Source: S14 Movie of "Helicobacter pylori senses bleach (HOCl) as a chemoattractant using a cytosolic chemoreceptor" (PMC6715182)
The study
The authors test which chemicals the cytosolic chemoreceptor TlpD responds to, using purified signalling proteins and assays of live swimming bacteria. One chemical tested is hypochlorous acid (HOCl, bleach), an oxidant made by neutrophils during inflammation.

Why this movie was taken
It is a point-source assay with the tlpABC mutant of strain G27, which lacks TlpA, TlpB and TlpC and has TlpD as its only chemoreceptor. A glass micropipette is lowered into a swarm of motile bacteria and releases a gentle, constant flow, set low enough not to push the bacteria. Two panels: left, pipette with buffer (500 mM sodium phosphate, pH 6.7); right, labelled NaOCl, pipette with 10 mM HOCl in the same buffer. Filming begins before treatment. No fluorescent marker is described. The assay was filmed with a 40× objective at 37°C and 30 frames per second; the real time per frame of this file is not certain. Scale bar 10 µm.

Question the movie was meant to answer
Does the number or distribution of tlpABC bacteria in the field change during treatment, and does it differ between HOCl and buffer?

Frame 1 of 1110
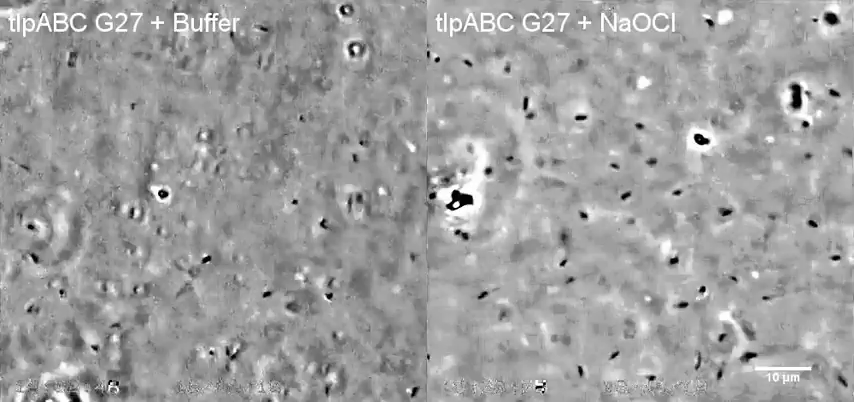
Each *Helicobacter pylori* cell is a short helical rod driven by a polar bundle of sheathed flagella, and it steers by changing how often it reverses. From other work, chemoreceptors control the kinase CheA through coupling proteins. CheA phosphorylates CheY, and CheY-P acts on the flagellar motors to promote reversals. Attractants generally lower CheA activity and lengthen runs, whereas repellents raise it, so cells reverse more and drift away. With TlpA, TlpB and TlpC deleted, these cells rely on TlpD, which sits in the cytosol and can sense only what enters the cell or changes its interior. The experiment asks whether HOCl, a neutrophil oxidant, sends these cells toward the source, drives them away or simply damages them; the buffer pipette controls for flow, pH and phosphate.

Filming starts before treatment, and both populations are dispersed as mostly single, phase-dark cells, with no accumulation or clearing that suggests a gradient. The compact dark mass in the NaOCl field may be clumped cells or debris. That field starts with more sharply focused rods, while many buffer-field cells appear as out-of-focus rings, so each panel must be judged against its own start. One frame cannot show which cells are swimming.

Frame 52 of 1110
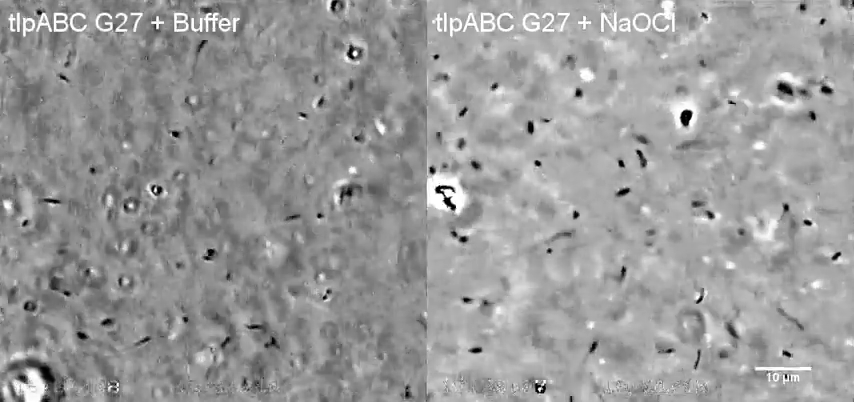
Both populations are swimming without a shared heading, which is the baseline expected before cells meet a gradient. Individual rods shift, turn and leave or enter the focal plane while others replace them. Headings differ between neighbours, so the cells' own flagella, rather than bulk flow, probably drive most of this movement. TlpD therefore still supports motility without the other three receptors, or at least their loss does not abolish it. The faint streaks several micrometres long are too long to be swimmers blurred within one exposure, so they are probably video residue.

Not every cell swims. In the NaOCl field, a pair beside the dark mass and a few single rods hardly move, probably stuck to the glass or non-motile. Passive motion is also present: a free dark clump in that field shifts by about 4–5 µm while the slow rods stay put, carried by weak flow or pushed by swimmers. The large mass keeps changing outline, perhaps tumbled by attached bacteria, though debris is possible.

Neither field shows accumulation or clearing, and no pipette is identifiable, so this interval says nothing yet about HOCl.

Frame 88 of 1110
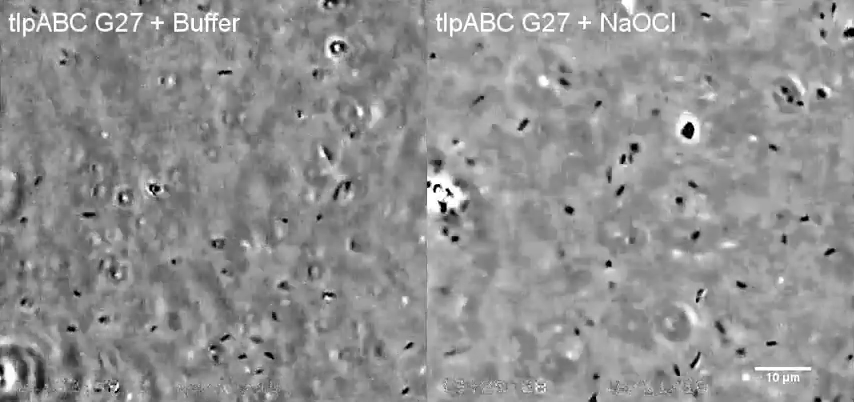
Both populations remain in their unstimulated state: swimmers exchange positions with cells in other focal planes, and neither field gains or loses cells beyond this turnover. I still see no pipette or directional movement, so there is no sign that TlpD is steering cells along a gradient.

The NaOCl field holds many slow or stationary cells. Several single rods stay almost in place throughout while others appear and vanish around them, and one of these rods swings to a new angle. That fits weak attachment to the glass, or a non-swimming cell turned by Brownian motion. Such cells could stay put whatever TlpD senses, so the response has to be judged from the mobile cells. Trails that linger behind some rods across frames are partly video residue and should not be read as runs.

The dark mass fills in, then looks fragmented, without shedding an obvious wave of cells; it is probably rotating or shifting focus.

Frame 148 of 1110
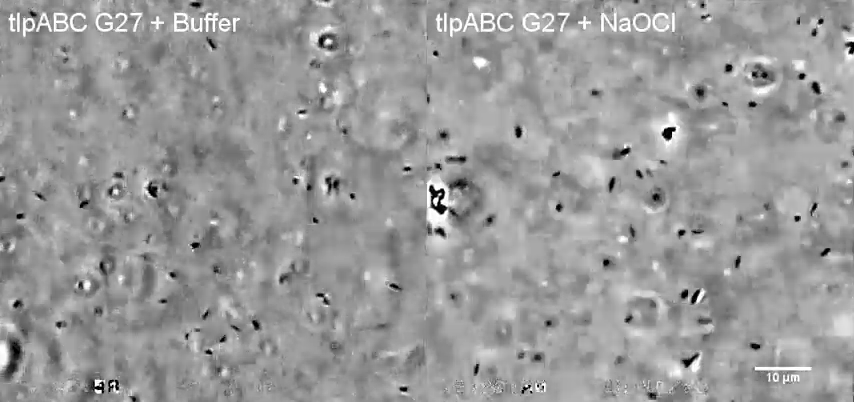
Both populations keep swimming without a shared heading. Rods in the NaOCl field leave and are replaced, while in the buffer field the number in sharp focus fluctuates without a clear trend. Still no pipette is identifiable, so TlpD-only cells show no response here, as expected if the gradient has not yet formed. Over this baseline, roughly two thirds of the rods that can be followed in each field move slower than about 5 µm/s, so both fields start with a large slow or attached fraction beside the swimmers.

The useful new detail is passive motion. In the NaOCl field, an out-of-focus particle slides steadily by about 10 µm toward the side where the large mass lies, a separate dark clump creeps the same way by a few micrometres, and the mass itself shifts outward. Several rods, probably attached, barely move. Objects at different heights are therefore probably carried at different rates by weak fluid drift. Any later redistribution must exceed this background before it counts as chemotaxis.

The grey disc now persisting beside the mass is probably an out-of-focus part of it, not cells gathering.

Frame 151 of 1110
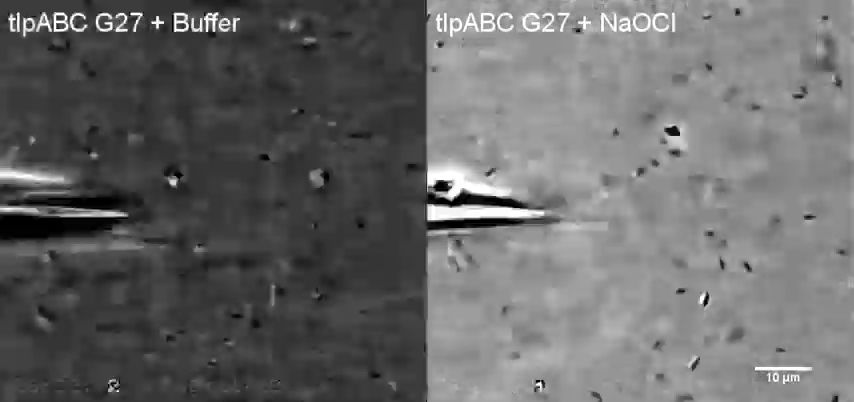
Treatment has now begun in both populations: a pipette tip enters each field, so the cells may be meeting a local gradient for the first time. A molecule as small as HOCl should diffuse tens of micrometres within about a second. At pH 6.7 most of it is uncharged and can probably cross the membranes to reach cytosolic TlpD, although reaction with the medium and cells would reduce the dose.

No response can be read yet. Rods remain scattered in both fields, including one beside the HOCl pipette shaft, with neither a cluster nor a cleared zone at either tip. Many rods have changed position in only three frames, so the movie probably skips time here; the abrupt background change also makes faint cells hard to compare.

The dark clump and probably one or two slow rods persist, so this is the same NaOCl field. The large mass apparently remains beside the pipette and should not be counted as recruited cells.

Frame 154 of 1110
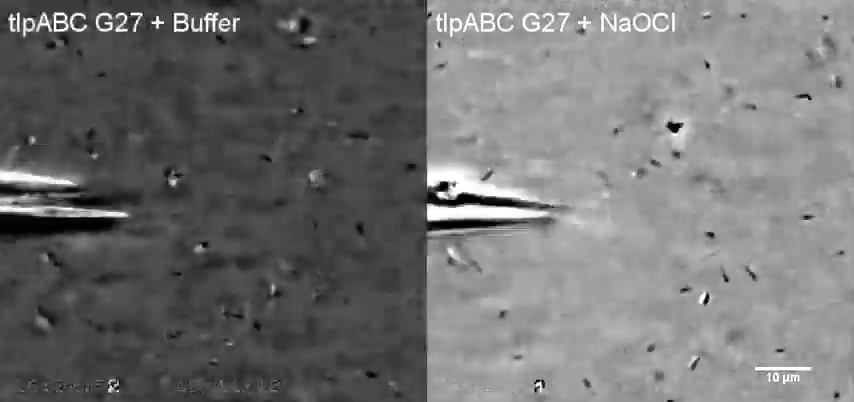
Neither population has visibly responded to its pipette yet. Most rods keep their places, and those that move shift or turn by no more than about a body length, including the small group of rods beyond the HOCl tip. Neither field shows cells converging on or leaving a tip. This is too short a time to judge chemotaxis: even if HOCl has already reached TlpD and altered CheA activity, a population needs many runs and reversals before a changed reversal rate shifts its distribution.

The cells just ahead of the tips are not swept outward, which fits a flow too gentle to push them, although three frames are a weak test. This continuity also supports a time skip just before the pipettes appeared, rather than a sudden behavioural change. A few faint rods become clearer in both fields, but this is probably image detail recovering after that cut, so they should not be counted as recruits.

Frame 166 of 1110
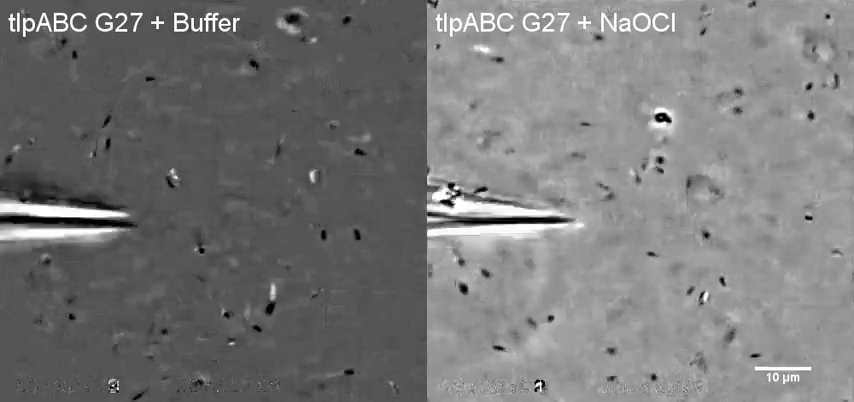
The bacteria still swim as individuals, and TlpD-only cells do not yet gather at or retreat from the HOCl source. More rods are now sharp in both fields, including several beside the HOCl pipette's shaft. They lie behind the outlet, and the buffer field gains sharp rods too, so this does not look like recruitment. Both pipettes change their optical outline, so their height or the focus is probably still shifting and revealing cells at other depths.

The buffer field shows how easily single tracks could mislead: two neighbouring rods above the shaft move several micrometres away from it without any HOCl. In the HOCl field, the dark clump drifts about 2–3 µm but stays about equally far from the tip, so the outflow is not obviously pushing it outward. The sparse zone just ahead of the HOCl tip was already sparse and has a counterpart in buffer, so it is not evidence of repulsion.

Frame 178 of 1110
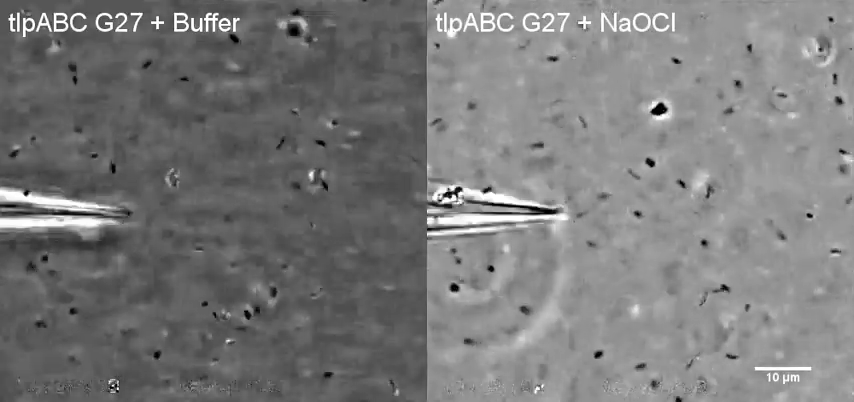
TlpD-only cells are present and moving in the water ahead of the HOCl pipette, but few are new arrivals. One rod has kept a position roughly 7 µm from the outlet since just before this interval began, another comes into focus about 13 µm almost straight ahead, and a third crosses about 4 µm to one side of the tip within a few frames. The matching zone in buffer stays nearly empty. Their presence gives no sign of repulsion. If HOCl acts as an attractant, TlpD would lower CheA activity, so cells reverse less while heading up the gradient, but three cells cannot show that, and rods also keep coming into focus elsewhere. The HOCl pipette itself is still settling and its tip draws back a few micrometres, which changes apparent distances.

The buffer field shows why caution is needed. One rod travels about 4–5 µm toward the pipette shaft without HOCl, and a loose group beyond and to one side of the tip was already there.

Several rods beside the HOCl shaft barely move and are probably attached. The broad, faint arcs there are probably out-of-focus optics, not a chemical front.

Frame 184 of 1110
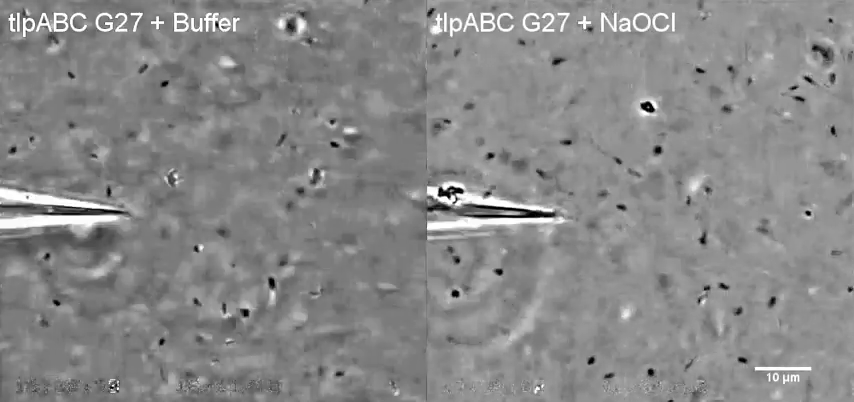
TlpD-only cells keep swimming and turning over near the HOCl outlet, with neither a lasting gathering nor a retreat. A rod about 13 µm ahead of the tip closes to about 10 µm and another comes into focus beside the shaft, 7–8 µm from the outlet. Meanwhile one rod ahead of the tip and others alongside the shaft fade or vanish, probably by leaving the focal plane.

The approach could be a run up the gradient, but the dark clump also drifts about 2 µm in nearly the same direction, so active steering accounts for only part of it at most. In buffer, a rod closes on the shaft by about 4 µm, again without HOCl.

These few cells look like ordinary turnover. Their continued presence within 10–15 µm still argues against strong, immediate repulsion, and the moving rods nearby suggest that HOCl has not broadly stopped motility.

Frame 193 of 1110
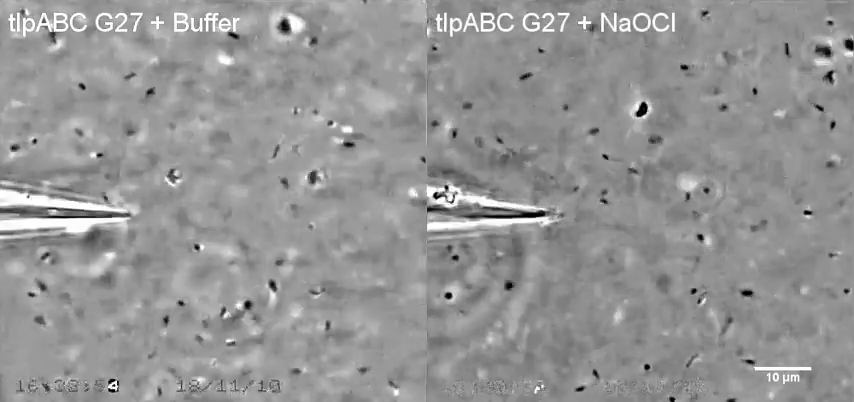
TlpD-only cells near the HOCl outlet are still moving independently, with some approaching it, some leaving and some hardly moving, so a population response is not yet visible. The rod ahead of the tip continues the approach seen in the last note, closing steadily from about 11 to 8 µm. A second rod farther to one side moves about 2 µm in a similar direction. Drift may contribute, since the dark clump shifts about 1 µm roughly the same way, but a neighbouring rod nearby stays almost still, and another travels about 5 µm the opposite way.

The steady approach fits a run with few reversals, as reduced CheA activity would produce, but one short track cannot separate that from chance. In buffer, two rods also move 2–3 µm toward the pipette shaft without HOCl.

The cell closest to the source neither turns back nor stops, which further weakens strong repulsion or rapid killing at this distance; its actual HOCl dose is unknown.

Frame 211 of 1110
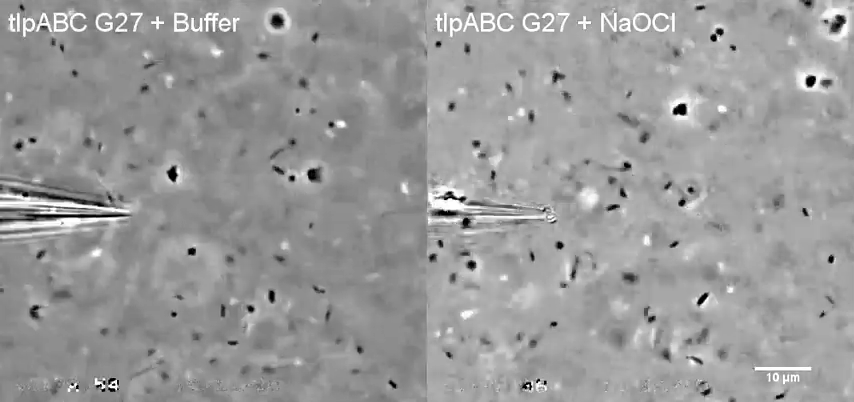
More TlpD-only cells now lie near the HOCl outlet, across what is probably a gap of about 13 s in the HOCl recording. Until just before this frame, the approaching rod closes to about 5 µm, then slips past to one side of the tip. That weakens the case for a run aimed at the source, though it again shows no reversal near it.

Then the HOCl field changes all at once: its clock jumps from about 23 to 36 s, the dark clump moves about 6 µm away from the pipette and the outlet's outline alters. Buffer rods stay in place and their clock still reads 54 s, so the buffer recording runs on without a break. From here on, cells in the HOCl field have had about 13 s more exposure than cells in buffer at the same point.

In the current frame, about six or seven rods lie within roughly 12 µm of the HOCl tip, where two to four were sharp before, while the buffer tip keeps its sparse surroundings. Rods are also more numerous farther from the HOCl tip. This is what attraction would look like after several more seconds of swimming, probably through lower CheA activity and fewer reversals up the gradient. A change of focus at the cut could also reveal cells, so lasting enrichment must confirm it.

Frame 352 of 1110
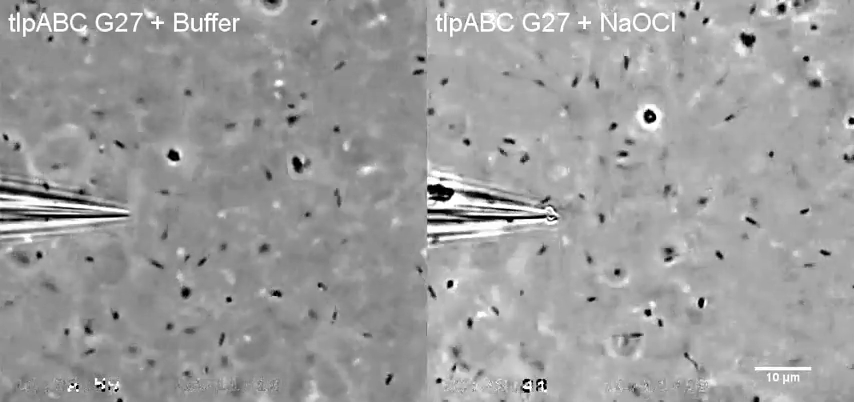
TlpD-only cells stay somewhat more numerous around the HOCl outlet than around buffer through most of this interval, without packing at the tip. On average about four rods lie within 10 µm of the HOCl tip, against one or two in buffer. Two or three come within about 3–5 µm just to one side of it, then disperse and are replaced by others. By the end the two tips are closer, about four or five against three or four, so the contrast fluctuates and is no firm cluster.

The close visits still argue against strong repulsion, and continued replacement near the tip suggests motility survives. About 5 s pass, with the HOCl source already in place for about 20 s. *H. pylori* in buffer reverses about once or twice a second in other work [PMC7834020], so each cell has had many chances to reverse; any bias from lower CheA activity is small enough to need averaging over many cells. The whole HOCl field also holds more sharp rods than buffer, roughly 62 against 53.

Passive drift complicates single tracks: one dark clump moves about 5–6 µm and a farther one about 13 µm, both toward the pipette side. A net shift of rods that way is not, alone, evidence of steering.

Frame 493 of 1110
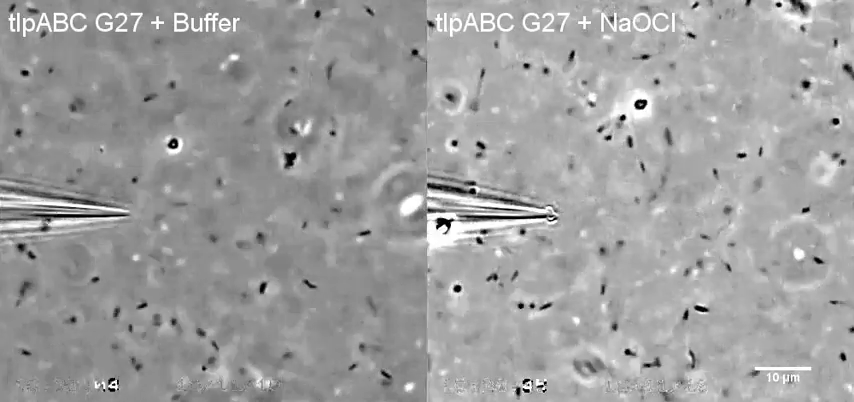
TlpD-only cells keep swimming up to the HOCl outlet and away again without building a cluster. One rod lies about 6 µm to the side of the tip and, shortly afterwards, a rod is within about 3 µm, perhaps the same cell; others later pass beside the shaft. By the end, only about two or three lie within 10 µm, fewer than before. Buffer falls too, to one or two, so the earlier difference at the tips has faded.

The HOCl field now holds more sharp rods several micrometres to the side of and behind the outlet, but similar loose groups occur in buffer. About 4.7 s pass, long enough for several reversals per cell at the rate known from other work [PMC7834020]. If TlpD is lowering CheA activity, the bias is therefore modest, and individual runs still hide it close to the outlet.

The free dark clumps shift only 2–3 µm in both fields while the rods rearrange much more, so drift explains less of this movement than before. The cells therefore remain motile, with no sign of strong repulsion or rapid paralysis.

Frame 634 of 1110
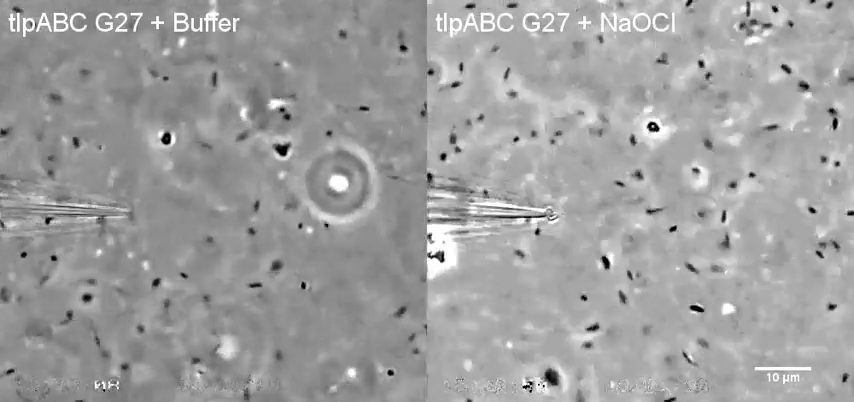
TlpD-only cells are becoming more numerous across the HOCl field, though they still do not gather at the outlet itself. About 70 sharp rods are now visible there, against the low 60s soon after the pipette came into focus, while buffer stays near 53. Only one or two lie within about 10 µm of the HOCl tip at the end of the interval, with about the same or fewer in buffer, and both pipettes have faded, so shifting focus may hide cells near them.

A looser population, roughly 10–25 µm ahead of the HOCl tip, is clearly denser than its buffer counterpart, as it was in the previous frame. Slow recruitment into a broad zone around the source would look like this, as expected if HOCl lowers CheA activity through TlpD and up-gradient runs last slightly longer. The rise is only about one cell in eight so far, so a change of focus in this field remains possible.

Drift also acts: out-of-focus particles travel roughly 13–20 µm toward the pipette side in both fields, while in-focus clumps move only about 2–4 µm. Because both fields share it, it does not explain why only one gains rods. One rod in the HOCl field stays put throughout, probably attached.

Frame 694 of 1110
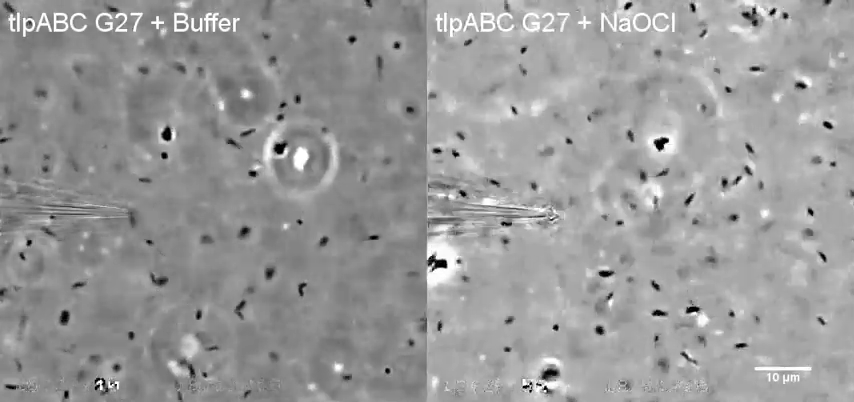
TlpD-only cells keep swimming through the water around the HOCl source, but they do not concentrate at its outlet. Only about two or three rods lie within 10 µm of the HOCl tip, and about two lie near the buffer tip. Farther ahead of the HOCl tip, a loose set of rods briefly comes together and spreads apart, and another small group now lies about 30–35 µm out. The zone 10–20 µm from the HOCl tip still holds more rods than in buffer, about 16 against 12, but this looser enrichment is not strengthening within the interval.

About two seconds pass, time for only a few reversals per cell, so little redistribution is expected. A weak TlpD-driven drop in CheA activity remains possible. Curved trails ahead of the HOCl tip are probably video residue rather than runs, while at least two rods keep their places and are probably attached.

Passive motion remains a confounder: out-of-focus particles slide about 8 µm toward the pipette side in both fields, whereas the free in-focus clump near the HOCl tip moves about 3 µm, partly away from it.

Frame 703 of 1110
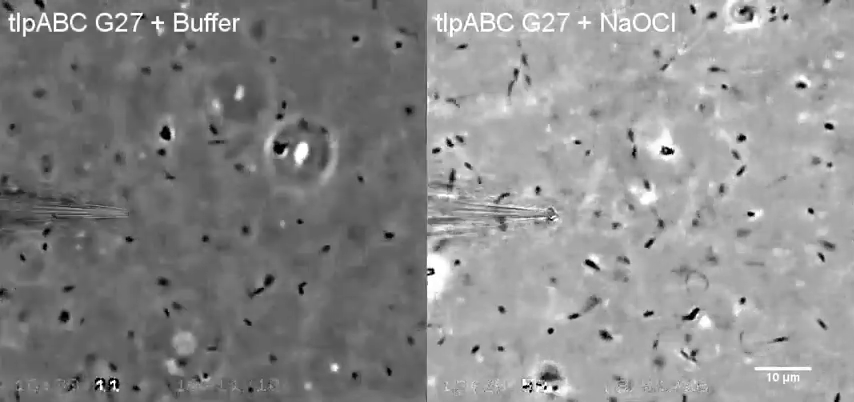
TlpD-only cells are running at full swimming speed within 15–25 µm of the HOCl outlet, with no net gathering there yet. One rod ahead of the tip travels about 10 µm in a nearly straight, oblique path without a visible reversal, ending about 17 µm from the outlet instead of 23. At 30 frames per second, which earlier clock advances roughly support, that is about 30 µm/s, so flagellar motors still work at this distance.

A second rod approaches from about 21 to 15 µm before blurring. Another first swims toward the pipette side, then turns and carries on roughly tangentially. Low CheA activity would favour such uninterrupted runs, but this interval probably lasts only about 0.3 s, so an unbiased cell might not reverse either.

Drift cannot explain the fast runs: the free clump moves under 2 µm, while neighbouring rods barely move. Only about two sharp rods lie within 10 µm of the HOCl tip, against about one in buffer, too small a difference to show attraction.

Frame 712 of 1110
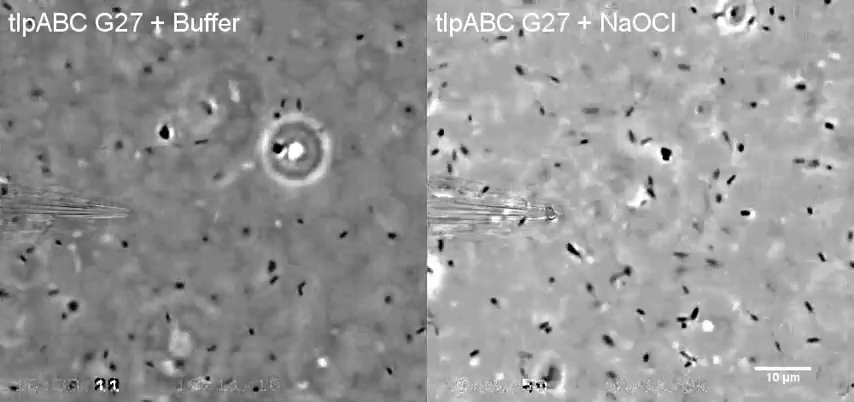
TlpD-only cells now make the clearest runs toward the HOCl outlet so far, though they do not yet gather there. One rod swims about 10 µm in a nearly straight line aimed at the tip, closing from about 33 to 23 µm at roughly 30 µm/s without a visible reversal. A second, aligned with its path, closes from about 11 to 7 µm, and a third, on the other side of the tip, from about 13 to 9 µm. The dark clump mainly tumbles in place, shifting under 1 µm, so flagellar propulsion rather than drift moves these cells.

Such runs fit TlpD lowering CheA activity as HOCl rises, but over roughly 0.3 s they could also be chance headings, and elsewhere in the field other rods run away from the source. The oblique runner from the last note carries on past the outlet, staying about 16–18 µm away. Most sharp buffer rods shift little. About three rods lie within 10 µm of the HOCl tip, against one or two in buffer.

